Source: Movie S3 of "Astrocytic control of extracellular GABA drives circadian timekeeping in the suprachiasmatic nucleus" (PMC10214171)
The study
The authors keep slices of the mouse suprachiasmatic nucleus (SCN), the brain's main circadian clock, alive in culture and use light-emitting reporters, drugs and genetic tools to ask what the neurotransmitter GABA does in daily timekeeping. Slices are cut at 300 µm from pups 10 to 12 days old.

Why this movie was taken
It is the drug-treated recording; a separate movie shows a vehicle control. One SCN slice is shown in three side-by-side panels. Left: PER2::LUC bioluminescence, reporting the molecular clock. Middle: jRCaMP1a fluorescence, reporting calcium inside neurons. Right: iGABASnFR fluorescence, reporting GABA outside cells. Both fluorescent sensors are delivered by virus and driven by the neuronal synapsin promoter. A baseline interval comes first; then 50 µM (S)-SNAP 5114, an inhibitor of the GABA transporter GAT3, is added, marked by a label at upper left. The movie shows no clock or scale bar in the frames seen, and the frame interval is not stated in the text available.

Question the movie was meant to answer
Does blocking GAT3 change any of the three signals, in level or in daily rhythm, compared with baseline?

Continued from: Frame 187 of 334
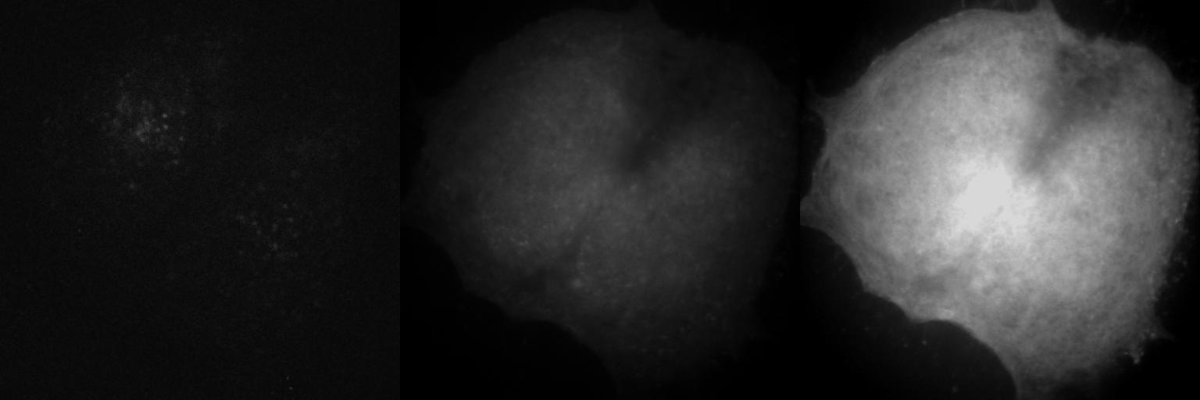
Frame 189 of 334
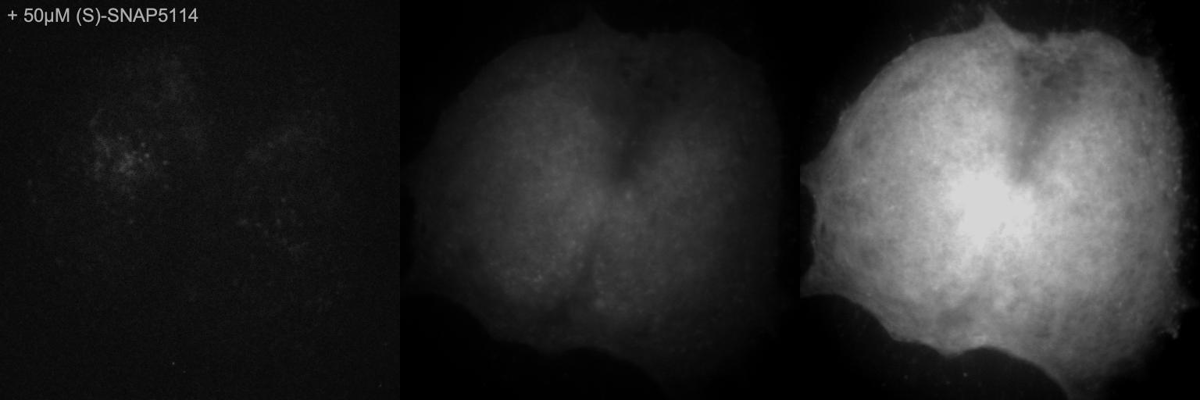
GAT3 inhibitor is now present: the label appears at frame 188, where no image was taken, and by frame 189 the slice sits rotated by about 16 degrees, as expected if it was handled to add the drug. Extracellular GABA cannot be read from this step. iGABASnFR is brighter, but by only a few per cent in the nuclei and by about a tenth in tissue beyond them, and fine detail is softer, so much of the change is probably focus or position. In drug-free cycles GABA was about to fall at this point; what matters is whether the daytime fall still follows.

The clock shows no immediate disruption. The small clusters still glow, and fainter PER2::LUC now emerges dorsally and toward the ventricle, about where the main rise should start. Neuronal calcium is similar or slightly higher, with jRCaMP1a outlining both nuclei and ventral cell bodies still visible. The neurons have therefore not been visibly silenced so far.

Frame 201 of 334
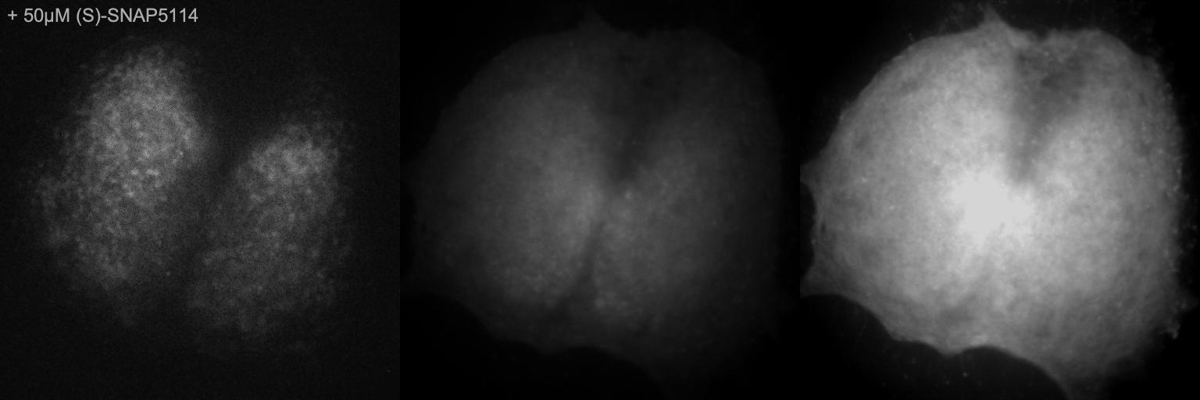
With GAT3 inhibited, the slice enters circadian day, but extracellular GABA falls little. In drug-free cycles iGABASnFR declined by about 6% in the nuclei over this phase as neurons became active. Here it eases by only 2 to 3%, and tissue outside the nuclei eases just as much, so part of that is probably settling after handling. This suggests that GAT3-dependent uptake contributes to the daytime fall, though one day cannot exclude other causes. Midline saturation limits the amplitude estimate, and 50 µM of this drug should also reach GAT2 and partly GAT1 [PMC7317212].

The clock restarts near its predicted time. PER2::LUC recovers dorsally and along the ventricular border by frames 191 to 193, then rises and spreads ventrally, absorbing the small clusters. Neuronal calcium still leads: jRCaMP1a peaks around frame 197, no lower than on the drug-free days, then eases. Sustained GABA therefore has not blocked daytime activation, perhaps because GABA receptors desensitise or intrinsic daytime excitability prevails; later cycles must show whether amplitude or period changes.

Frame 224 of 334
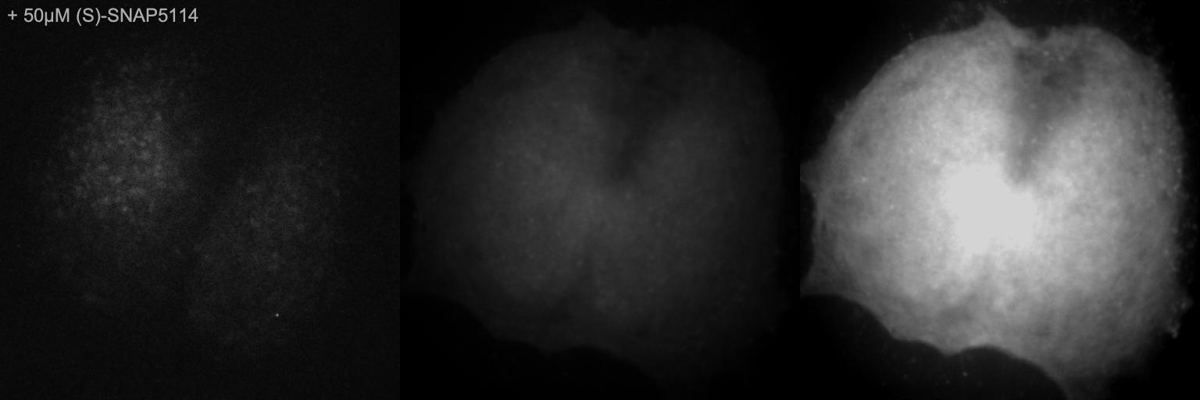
The first PER2 crest under GAT3 inhibition arrives on schedule but is lower. PER2::LUC peaks around frame 208, about 48 frames after the last drug-free crest, with roughly three quarters of that crest's height; drug-free crests had dropped by only about a tenth per cycle. The clock therefore keeps time while accumulating less PER2, though the slice's new position could contribute. PER2::LUC then falls to near background in most cells by frame 224. Phase order survives too: the ventricular borders and dorsal cells crest first, and the medial group in the brighter nucleus fades last. Calcium also keeps its lead, with jRCaMP1a declining before the crest and losing both nuclear outlines by about frame 216, although its floor stays higher than on drug-free nights.

Extracellular GABA climbs from about frame 206, the usual phase, but from a higher starting level; iGABASnFR brightens in the nuclei and its saturated midline zone expands. A rise with GAT3 inhibited could mean incomplete block, other transporters or rhythmic non-synaptic release, although continuing accumulation would look similar. The next daytime phase should separate these.

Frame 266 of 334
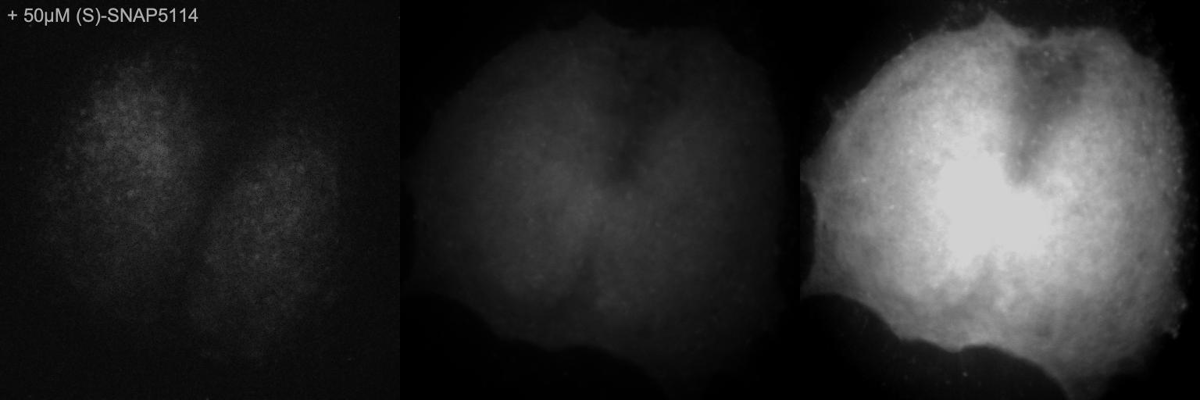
The clock completes another cycle under GAT3 inhibition on time but strongly damped. PER2::LUC bottoms around frames 231 to 238, when the small clusters again stand out, then returns dorsally and along the ventricular border by frame 245. It crests around frame 256, about 48 frames after the last crest, at only about half that height, and is falling by frame 266. Border and dorsal cells still crest about 5 frames before deeper cells, so the loss lies in how much PER2 the cells make or how many contribute, rather than in a breakdown of phase order. Neurons still activate first: jRCaMP1a outlines both nuclei by frame 238 and peaks near frame 246. Its daily swing is about 30% smaller than at baseline, with a lower peak and a raised night floor.

Extracellular GABA shows no daytime fall while calcium is high; iGABASnFR holds level to about frame 246, then steps up again around the PER2 crest as the saturated zone enlarges. The lost fall supports GAT3-dependent daytime clearance, and the new step suggests night-time accumulation that day no longer removes. Damping alongside persistent GABA fits feedback onto the neurons, but a nonspecific drug effect is possible.

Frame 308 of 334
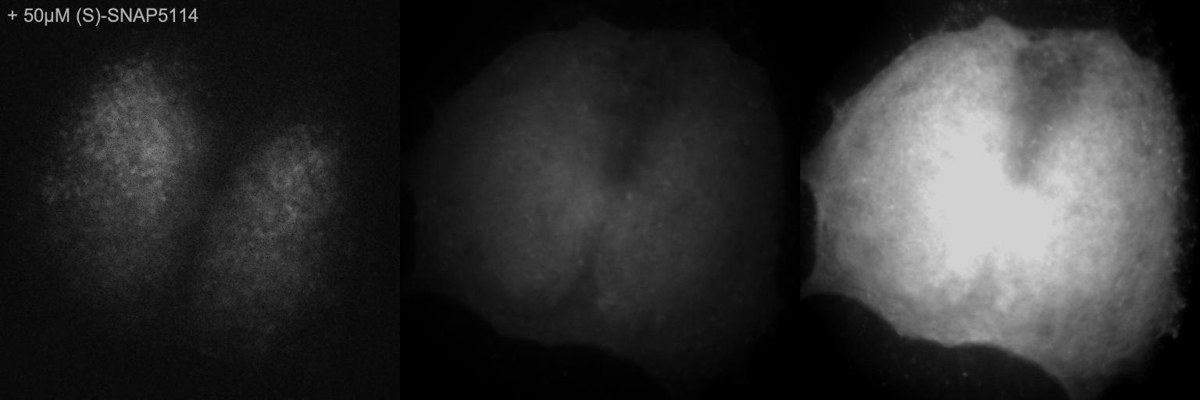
The clock completes a further damped cycle under GAT3 inhibition, with a PER2 crest around frame 305, 48 to 49 frames after the last, so its period shows no obvious change. The crest is only about 40% as high as the last drug-free one, though slightly above the previous crest, so the damping has not deepened further. PER2::LUC bottoms around frames 278 to 283, the small clusters stand out by frames 280 to 287, and the main rise starts dorsally and along the ventricular border by frame 294. By frame 308 the border cells are already past their crest while deeper cells are at theirs, so the spatial phase order survives. Neurons still activate first: jRCaMP1a outlines both nuclei from about frame 280 and peaks near frame 293, but its daily swing is now little more than half the baseline swing.

Extracellular GABA stays high throughout this active phase. Even in unsaturated parts of the nuclei iGABASnFR shows no daytime fall, only a near-level stretch followed by a slight rise, so display saturation alone does not explain the loss. Rhythmic GAT3-dependent clearance thus looks important for GABA's daily fall. Its block leaves the timing of clock and calcium intact but goes with weaker rhythms in both.

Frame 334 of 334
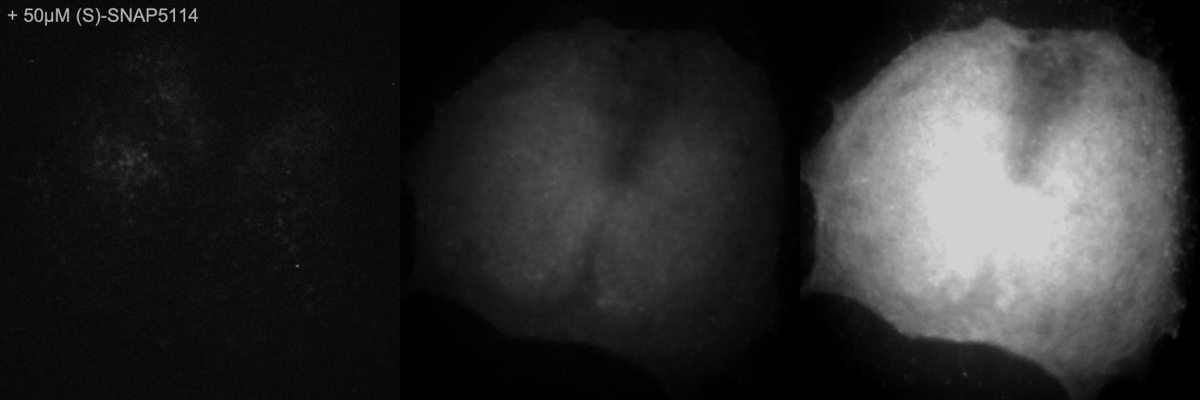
The clock finishes its last recorded PER2 decline and is about to restart, so the cycle survives several days of GAT3 inhibition, though at low amplitude. PER2::LUC falls from frame 308 and reaches near background around frames 325 to 330, about 48 frames after the previous trough. The cluster in the brighter nucleus emerges from frame 325, a weaker one appears in the other nucleus, and a faint signal returns dorsally along the ventricular border by frame 334. Neurons still lead: jRCaMP1a recovers from about frame 321 and outlines both nuclei, with ventral cell bodies visible. The night floor it rises from is the highest of the recording, so the neurons' daily calcium contrast is still shrinking.

Extracellular GABA stays high through this PER2 decline and trough, with iGABASnFR creeping up by a further 2% or so. It ends about 15% above its level just before the drug, having risen mainly in night-time steps with no daytime fall between them. In this slice, GAT3 inhibition goes with a flattened, slowly climbing GABA signal, probably through lost daytime clearance, and with damped PER2 and calcium rhythms that keep their period and order. Display saturation, the shift in focus when the drug was added and the use of one slice leave the exact sizes open.

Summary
SCN neurons run a PER/CRY feedback loop of about 24 hours, and coupling keeps them in a fixed sequence. PER2::LUC crested near frames 17, 65, 112 and 161 before the drug. The spacing of about 48 frames implies roughly half an hour per frame, if the period is near 24 hours. Each cycle started in dorsal cells and along the ventricular border, which crested about 5 frames before deeper cells. Neuronal calcium (jRCaMP1a) peaked 10 to 12 frames before PER2. Extracellular GABA (iGABASnFR) ran opposite to calcium: it was lowest at the calcium peak, climbed through the PER2 crest, and peaked 5 to 11 frames after calcium began to recover.

The GAT3 inhibitor label appears at frame 188. GABA then lost its daytime fall and climbed in steps. PER2 still crested on time, near frames 208, 256 and 305, but its height fell to about 75%, 36% and 40% of the last baseline crest. The daily calcium swing shrank to roughly half by the end.

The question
Yes: all three signals change, but not their timing. The iGABASnFR rhythm in the nuclei fell from about 4.4% to 0.7% of its mean level, while the level rose about 15% in unsaturated tissue. This suggests that GAT3 normally clears GABA by day. PER2::LUC and jRCaMP1a kept their period of about 48 frames, their order and their spatial phase map, but lost amplitude; calcium peaks fell while its night floor rose. In the vehicle recording, GABA kept a daily fall of 6 to 7%, PER2 crests declined only about 5% per cycle, and the calcium swing did not shrink. Drift and handling alone therefore do not explain the changes. The first step at drug addition is not evidence of raised GABA, because the slice rotated and lost focus. One slice per condition, midline saturation and the drug's action on other GABA transporters [PMC7317212] limit the sizes and the assignment to GAT3.

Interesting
1. A small cluster in each nucleus stays visible while its neighbours are near their PER2 trough (frames 38-48, 134-143, 182-189, 325-334). Its brightest cells have a higher floor and turn up a few frames early, yet crest with the rest, so they may be a distinct cell type with its own waveform. I am confident of the pattern, but not of its cause. Single-cell traces followed by staining for VIP, AVP or GRP would test identity.

2. Calcium recovers before GABA starts to fall (frames 28-39, 172-187), and neurons still activate when GABA stays high (frames 280-294), but with a smaller swing. Ambient GABA may limit the strength of the daily rhythm without setting its timing. Confidence is moderate. Patch recordings of tonic GABA current across the day, with and without the drug, or adding a GABA-A blocker with it, would test this.

3. The baseline GABA rhythm is strongest inside the nuclei and fades with distance from them. The SCN may be its source, with the remainder outside due to diffusion or widefield blur. Confidence is moderate. Confocal imaging and astrocyte-specific *Bmal1* deletion would help distinguish a local astrocyte source from spread.

